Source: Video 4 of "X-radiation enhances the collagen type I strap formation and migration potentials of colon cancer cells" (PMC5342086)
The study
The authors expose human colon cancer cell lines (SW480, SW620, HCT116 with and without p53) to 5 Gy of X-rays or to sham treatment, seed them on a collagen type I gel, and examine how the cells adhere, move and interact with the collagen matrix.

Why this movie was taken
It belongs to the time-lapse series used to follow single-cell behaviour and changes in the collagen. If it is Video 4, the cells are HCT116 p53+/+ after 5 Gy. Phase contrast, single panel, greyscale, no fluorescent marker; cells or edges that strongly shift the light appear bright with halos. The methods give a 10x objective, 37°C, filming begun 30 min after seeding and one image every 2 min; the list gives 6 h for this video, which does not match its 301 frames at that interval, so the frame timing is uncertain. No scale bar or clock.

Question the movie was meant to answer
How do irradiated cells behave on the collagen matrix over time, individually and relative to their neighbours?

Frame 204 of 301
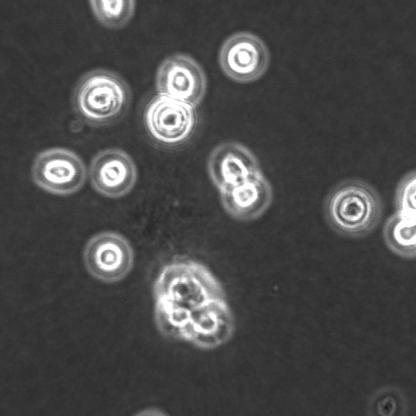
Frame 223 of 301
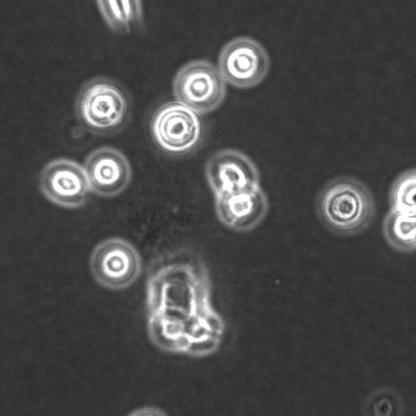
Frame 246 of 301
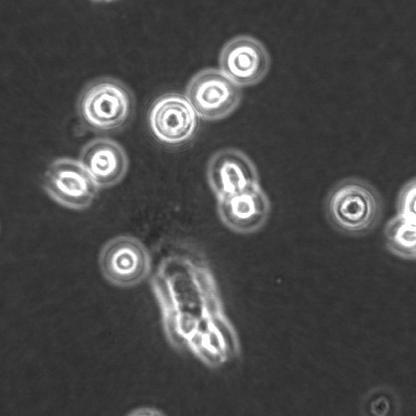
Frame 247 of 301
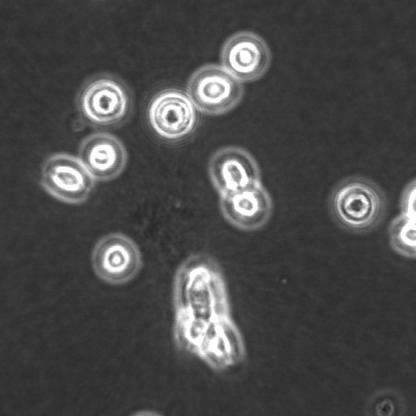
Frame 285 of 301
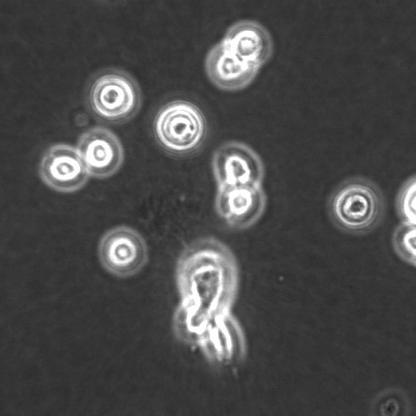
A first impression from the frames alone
Rear release in one frame recoils the gel far away but gives almost no forward travel. Seen: the hazy fringe disappears, the flat cell's rear withdraws by more than half a rounded cell's diameter, and the lone cell, left-hand doublet, upper cells, patch and right-hand cells all step away from the unit. The front hardly advances, and later frames show no net progress. Known: fibroblasts on deformable fibres can store matrix strain and use its release to move forward. Inference: here the stored energy goes into the gel rather than into forward travel, perhaps because the front grip is weak. A single small unit loading most of the field, without a forward slingshot, is the most distinctive event in the movie.

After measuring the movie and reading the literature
Cell's tail lets go, gel springs outward
In one clear event, the back of a large crawling cell snapped forward within one frame while its front hardly moved, and all 14 tracked cells and marks around it sprang outward, which looks like the stretch-and-release step already described for other cells.

A large flat cell with small companions crawls over a collagen gel in what is most likely the paper's Video 4. What is untested comes first: no loading of the gel before the event could be shown, there are no beads or force measurements, and no other movie can serve as control.

What is seen is one clear event. Between frames 246 and 247 the hazy back edge vanishes and the rear snaps forward, the largest change in the file. All 14 tracked objects, four of them marks that are not cells, move outward. Those on the left go left, on the right right, so the stage did not jump. A radial field centred just beside the unit's rear leaves 24 of 396 units of squared motion, against 242 for a uniform shift and 68 for a linear stretch. The displacement hardly falls with distance: exponent 0.27, range -0.13 to 0.39. It continues weakly for two frames. A gap of one or two frames cannot be excluded, because the image-similarity test is mixed.

The reader's second claim needs correcting. The front moves only 6-8 px, about as far as the gel, but the rear gains 33-41 and the body's centre 28-30 px. The gain lasts to about frame 265 and then half is lost; the net is 16 px. The front held at the release, so weak front grip does not explain its small step.

Three smaller outward jolts (130-131, 177-178, 194-195) pass z = 5, but their radial fits, where tested, are moderate and one rear step depends on the threshold. Rear steps without recoil, and recoil-like steps without rear motion, also occur. Repetition is therefore likely but not shown. The front's advance came mostly outside these events: 90 of 107 px.

The best explanation, about 80%, is that the rear came loose, at its adhesions or through a broken collagen strand, and strained gel sprang back. Stored strain and adhesion failure are inferred. The failed loading test counts against it, though crawling cells are poor gauges of slow strain. Active pulling would have drawn the gel inward.

The paper reports the long leader-follower movement, but no recoil, in its text, Fig. 1-4 or S1-S5. Slingshot migration (PMC6414652) already describes trailing-edge failure, recoil and body translocation, including in collagen. What is left is one new example in colon cancer cells, with neighbours as tracers.

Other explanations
1. Stage jump: excluded by opposite motions on opposite sides, under 1%. 2. Focus or zoom change: displacement would grow with distance; affine fits worse; about 2%. 3. Missed frames: aligned cell images at 246-247 resemble neighbouring pairs for many cells (0.995 against 0.994/0.996; 0.957 against 0.957/0.962) but inner-left, lower-right and corner objects look nearer lag 3 or more. A gap of one or two frames cannot be excluded (5-10%). Intervals of 1, 3, 5, 10 frames elsewhere reach at most R2 0.73 and amplitude 4.7 against 0.90 and 5.0 here; the amplitude alone is thus not unique at lag 10. 4. Active pulling-in of the rear: should draw the gel inward; about 3%. 5. Cells moving by themselves: non-cell marks move too; 1%. 6. Breakage of a collagen strand or strap instead of adhesion: about 20% of the recoil family, not separable in phase contrast.

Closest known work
Nearest: PMC6414652 (opened, passages), slingshot migration: fibres stretched, trailing-edge adhesion fails, sudden recoil, body translocation, bead displacements from the former trailing edge; 3T3 cells also in 3D collagen I; the mode was screened in several cancer lines. Same: sequence at release, field near the rear, body jump. Left as new: a probable HCT116 leader-follower unit after X-rays on collagen, with bystander cells as tracers and a nearly flat falloff across the field, in one event. Differs: no loading phase demonstrated here. PMC10104511 (opened, passages): displacement beyond 100 micrometres in fibrous gels and collagen on drug release of force; stem cells, not migration. PMC10760762 (opened for passages; no match for recoil, retract, release, detach, relax): abstract says leader cells exert more traction on collagen. PMC10400639 (not opened; abstract): long-range cell-cell force transmission. Searches: checks.

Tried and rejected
Loading before events: not found, so the inward-drift evidence from a check in the first version is withdrawn. Recoil and rear steps do not match one-to-one: of 11 rear steps over 9 px (frames 125-301), 4 are the listed events, 197 and 262 have weak outward steps (1.0, 1.25 px), and 130, 155, 170, 177, 194 have little or none; outward steps over 1 px at 187, 190, 229, 290 have no rear step. Some rear steps are segmentation jumps. Correlation over all frames only 0.32, and the 'excluding 247' value is identical because the filter had already dropped 247. Template boxes first displaced by about 17 px (corrected in 13); checks stopped on errors (38 after the bootstrap; the rest was rerun in 41). Segmentation failed after frame 275 in a check, replaced in 21. A pooled gap test looked like lag 5 (0.937); the cell-by-cell test (32) gave a mixed but mostly adjacent-frame result. The first version's 'centre held to frame 280' was wrong and is corrected. No scale or clock, so no speeds.

